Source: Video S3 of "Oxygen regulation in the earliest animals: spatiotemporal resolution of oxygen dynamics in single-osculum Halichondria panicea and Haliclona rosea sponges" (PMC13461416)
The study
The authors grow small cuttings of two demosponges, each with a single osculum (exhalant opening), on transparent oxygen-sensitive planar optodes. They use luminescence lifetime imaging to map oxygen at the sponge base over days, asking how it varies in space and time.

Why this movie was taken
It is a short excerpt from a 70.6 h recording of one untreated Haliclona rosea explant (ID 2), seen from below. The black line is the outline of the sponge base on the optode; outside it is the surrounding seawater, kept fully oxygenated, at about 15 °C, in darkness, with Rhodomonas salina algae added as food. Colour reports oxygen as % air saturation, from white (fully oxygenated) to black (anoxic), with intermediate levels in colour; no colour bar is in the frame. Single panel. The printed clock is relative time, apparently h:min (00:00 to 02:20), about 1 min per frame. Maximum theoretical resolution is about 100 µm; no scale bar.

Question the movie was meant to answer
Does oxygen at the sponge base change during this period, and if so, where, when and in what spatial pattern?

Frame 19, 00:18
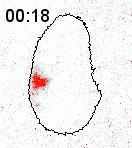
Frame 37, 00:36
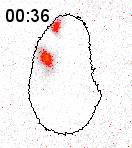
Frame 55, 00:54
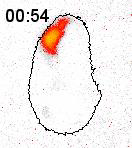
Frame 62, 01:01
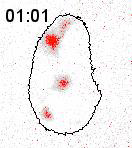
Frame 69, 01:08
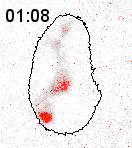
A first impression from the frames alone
A single sweep of oxygen loss crosses an untreated sponge, with recovery behind it. Seen in frames: patches arise at one flank, then an axial band forms, then a last patch creeps toward the bulge. Earlier sites are mostly near saturation again as later ones fail. Established: without circulation, basal oxygen depends on canal flow, diffusion and respiration. Inference: a slow signal or contraction closes and reopens successive canal territories. Neither a fixed respiratory hotspot nor a whole-pump arrest predicts this order. The sweep is stepwise, so it may be a relay between territories rather than a smooth wave.

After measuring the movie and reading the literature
Oxygen loss crosses a sponge, skipping one strip
In one two-hour event in one undisturbed sponge, low oxygen appeared first on one side and last on the other with recovery behind it; the authors already call this a one-way wave, though the pixels show one break, a thin strip of tissue that stayed almost fully oxygenated as the low oxygen passed to its other side.

The cause cannot be tested here: flow, ostia, osculum and canal anatomy were not recorded with this movie, and it holds one event in one explant.

The first reader saw oxygen loss pass once across an untreated Haliclona rosea base, with earlier sites recovering as later ones failed. That is correct. With the paper's colour bar, the first, lowest and last low-oxygen moments of each pixel all run from the left flank to the bulge (R2 about 0.8), while surrounding water stays flat. Eleven regions give the same order (Spearman 0.81, p=0.004), though not strictly: a lower-left patch starts late. When the axial band is deep, the left side is back at about 99%.

The sweep is uneven. Half the affected pixels begin to fall within 13 minutes, where a constant-speed front predicts a fifth. Between the left and axial territories a strip stays above about 94%. In Video 2's synchronous event the same strip falls to about 12%, so it is neither dead sensor nor permanently ventilated. The left and later regions are separate in space and time at thresholds from 95 down to 85%.

Several measurements limit this. At 96-97% all regions join. From axis to bulge the low oxygen is continuous at every threshold, so there is one clear break, not a chain of jumps. A faint trail links the upper patch to the centre, though after the centre patch appeared. The strip is not shown to repeat: Video 2's early phase is uninformative. The first reader's "relay" is therefore possible, not established.

Left-to-right order repeats in one of two other movies of this explant, Video 2's early phase, with only five patches; Video 1's spiral has no net direction.

Best explanation, by inference: ventilation drops for a while in one canal region after another as respiration continues. The pace, about 1.2 um/s if pixels are 100 um, is far below published sponge contraction waves of 41 to 80 um/s. A weak continuous front, flow trading between canals, or a fast wave above the base remain open.

The main finding is not new. The paper names this event #5 a "unidirectional wave", shows it in Fig. 2A and Video S3, and proposes localized, mobile reductions in ventilation. Left over are the onset timing and the break, a modest qualification of its "single, continuous front", which refers to one vertical transect (Fig. 5A). Onset maps of all events in the 70.6 h record, beside flow tracking, would decide whether the strip recurs.

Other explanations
1. A slow but continuous front, uneven in depth, which passed the strip too weakly to see well, ~20%. For: joins at 96-97%, continuous second half. Against: new centre patch already visible ~f55, before the faint link; half of onsets within 13 min.
2. Hydraulic trading of flow in the shared single-osculum canal system, ~15%. For: upper patches begin to recover at f50-55 as centre and lower-left patches appear. Against: one coincidence; no flow data.
3. A fast contraction wave above the basal plane touching it in places, ~10%. Against a wave followed directly: ~1.2 um/s here vs 41 (6-107) um/s in Aplysina and 50-80 quoted for Ephydatia.
4. Moving respiration hotspot, ~3%; no supporting data.
5. Passive diffusion of low oxygen, or optode, drift or display artefact, ~2% together: recovery behind, starts ahead, flat background, near-zero outside rate.
Rivals 1-3 and the relay are variants of changed ventilation.

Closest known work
Nearest: PMC13461416 (source, opened): same event, same wave name, same local-ventilation explanation. Left as new: only the onset timing and one break in the front.
PMC9473484 (opened at passages): contraction waves with local ostia closure, 41 um/s; same local closure, much faster, no oxygen maps in passages read.
PMC11883242 (opened at passages): Ephydatia contraction cycle passes end to end; ATP and glutamate; no oxygen in passages read.
PMC10507823 (opened at passages): modules may respond asynchronously; no travelling front in passages read.
PMC1502136 (search opening only). Kumala 2021 Mar Biol and Schlappy 2010 are cited by the source but were not opened. Search for oxygen fronts in sponge tissue gave nothing closer.

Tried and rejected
Drift, noise, single-frame glitch or threshold as source of the direction: rejected. Strip as dead sensor or permanently ventilated tissue: rejected by Video 2's synchronous phase. Direction imposed by outline: Video 1 gives none. Constant-speed front: predicts 19% of onsets in the busiest 13 frames, observed 51%.
Came out against my first reading: a jump at every step (axis to bulge is continuous), complete separation (fails at 96-97%), and repeat of the strip in Video 2's early phase (uninformative). Hydraulic coupling: one coincidence, too few to test. Not possible: flow or canal anatomy, other events of the 70.6 h record, second animal.

